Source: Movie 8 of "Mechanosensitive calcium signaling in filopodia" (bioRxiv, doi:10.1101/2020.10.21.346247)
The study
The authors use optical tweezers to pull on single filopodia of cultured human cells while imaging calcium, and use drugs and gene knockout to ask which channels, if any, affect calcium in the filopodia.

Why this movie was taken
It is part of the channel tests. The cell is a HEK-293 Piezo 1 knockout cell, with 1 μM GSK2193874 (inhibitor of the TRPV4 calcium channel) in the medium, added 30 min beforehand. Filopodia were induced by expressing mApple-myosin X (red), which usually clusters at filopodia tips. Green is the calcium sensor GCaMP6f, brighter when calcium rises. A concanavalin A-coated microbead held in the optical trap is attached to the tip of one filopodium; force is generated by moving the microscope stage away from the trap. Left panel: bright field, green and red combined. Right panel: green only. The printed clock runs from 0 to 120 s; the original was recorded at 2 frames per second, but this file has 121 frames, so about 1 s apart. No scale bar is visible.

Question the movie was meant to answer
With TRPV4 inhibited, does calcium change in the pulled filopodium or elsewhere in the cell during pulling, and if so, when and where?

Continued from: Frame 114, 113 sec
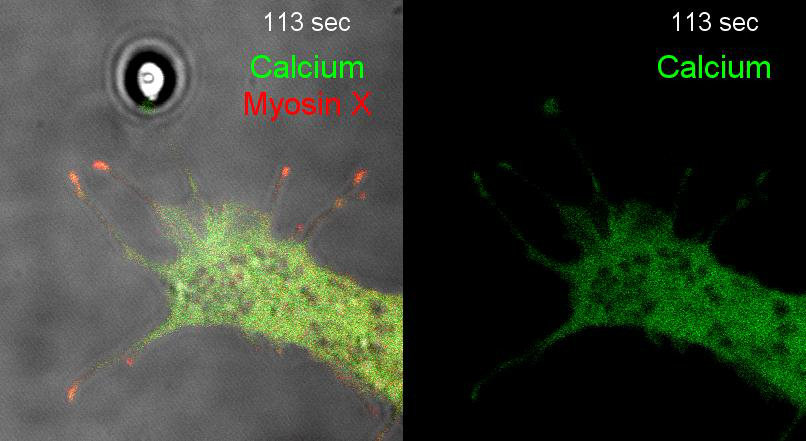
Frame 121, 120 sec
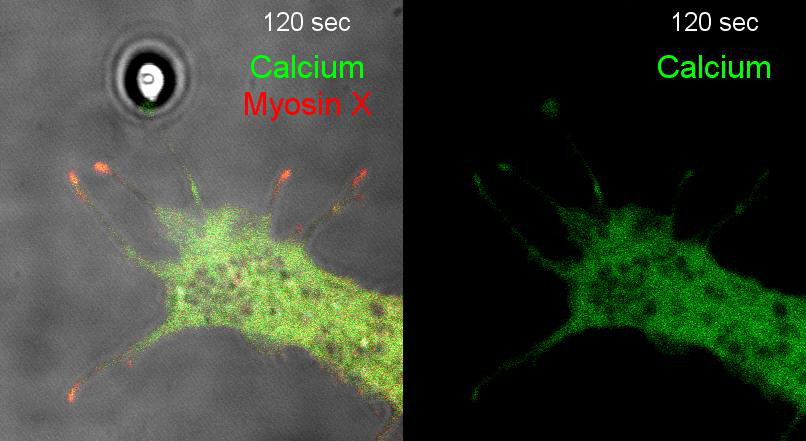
The cell holds its body calcium near the lower level it reached earlier. GCaMP6f continues its slow creep from 113 to 120 s and ends somewhat below its starting brightness, though at a different focal plane, and no new step or wave starts at the pulled filopodium. Pumping and leak still seem balanced. The basal shaft brightens, dims at 118 s and returns by 119 s, so its flickering is not a lasting change in calcium. The held tip remains faint but visible, and a thin thread still runs toward it. The bead now stands about a fifth of the filopodium's starting length further from the cell, yet is close to its starting position in the trap, which fits a slack membrane tether rather than a loaded core. Both sheets persist with uneven, ribbed fronts and no clear further advance.

Across the movie, calcium probably rose first at the held tip, then along the shaft, and later swept the body from near its base, while tension was building. This happened without Piezo1 and with TRPV4 inhibited, so neither seems essential here if block was complete. One cell without an unpulled comparison cannot prove that pulling caused the rise, or identify the route.

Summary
The cell keeps cytosolic calcium low by pumping, so local entry or store release can raise it sharply. At 0 s GCaMP6f is moderate in the body and faint in filopodial shafts. The stage draws the cell steadily away, and the bead is pulled after it until about 73 s, so tension builds. The held tip doubles its signal by 12–13 s and rises again from 18 s; the shaft follows down to its base by 21–23 s, while free filopodia do not. The lower shaft brightens again from 36 s and the adjoining cytoplasm by 40–42 s. The body then rises in steps at about 50–51, 54 and 58 s. From 59 to 61 s a wave crosses it from near the pulled base, and calcium rises in free filopodia, with peaks at 63 and 68 s. The wave's speed and strength suggest regenerative store release, although widespread entry is possible. A neck forms below the held tip before the wave and opens into a gap as the shaft's cytoplasm withdraws toward the base. From about 66 s a thin sheet, probably a lamellipodium, spreads beside the pulled root; a second forms on its other side by 85 s. Pumps probably clear the body from about 70 s, with a near pause at 80–85 s and a sharp fall at 86–89 s, when the bead also springs back and tension drops. The held tip shrinks from about 60 s, fades with the body after 85 s, and is faint by 98 s, when focus also shifts.

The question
Partly. With Piezo1 absent and TRPV4 inhibited, calcium very probably still rises: at the pulled tip from 10–15 s, along the shaft by 23 s, near its base by 42 s, and throughout the body by 61 s. Free filopodia respond mainly with the body wave. The body wave is clear; the early filopodial rise is less certain because there is no volume marker and focus varies. The bead's displacement shows tension growing during the rise and falling after it, but gives no calibrated force, and the filopodium is only about 7% longer at the wave. There is no unpulled control, so the movie cannot prove that pulling caused the rise, identify the channel, or confirm complete TRPV4 block. In the study's companion movies, a pulled filopodium in calcium-free medium keeps only a faint, steady tip, and one with stores emptied by thapsigargin still brightens at tip and shaft. Those single examples favour entry for the filopodial signal. Frames at 13, 23, 42, 51, 59, 68 and 87 s are most informative.

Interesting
1. The body builds calcium in steps (42, 51, 54, 58 s) before the wave, then peaks again near 68 s. Local entry may prime endoplasmic reticulum release until it becomes regenerative. I am moderately confident in the steps, less in the mechanism. Deplete stores with thapsigargin, block IP3 receptors, or remove external calcium, and pull again.

2. The cell spreads thin sheets on both sides of the pulled filopodium's root after the wave starts there. Calcium or tension may locally promote branched actin. The spreading is clear, its cause uncertain. Image an actin marker while buffering calcium with BAPTA or inhibiting Arp2/3, and uncage calcium without pulling.

3. The pulled shaft withdraws from the bead at 61–80 s, and the bead springs back at 86–89 s while a thin thread remains and body calcium falls fastest. This probably marks a membrane tether without an actin core, the usual outcome with concanavalin A beads in earlier work (PMC6689027). I am confident in the recoil, less in the tether, and unsure whether lost tension ended calcium entry. Image actin and a volume dye with calibrated force, and release the trap early to see whether calcium falls at once.

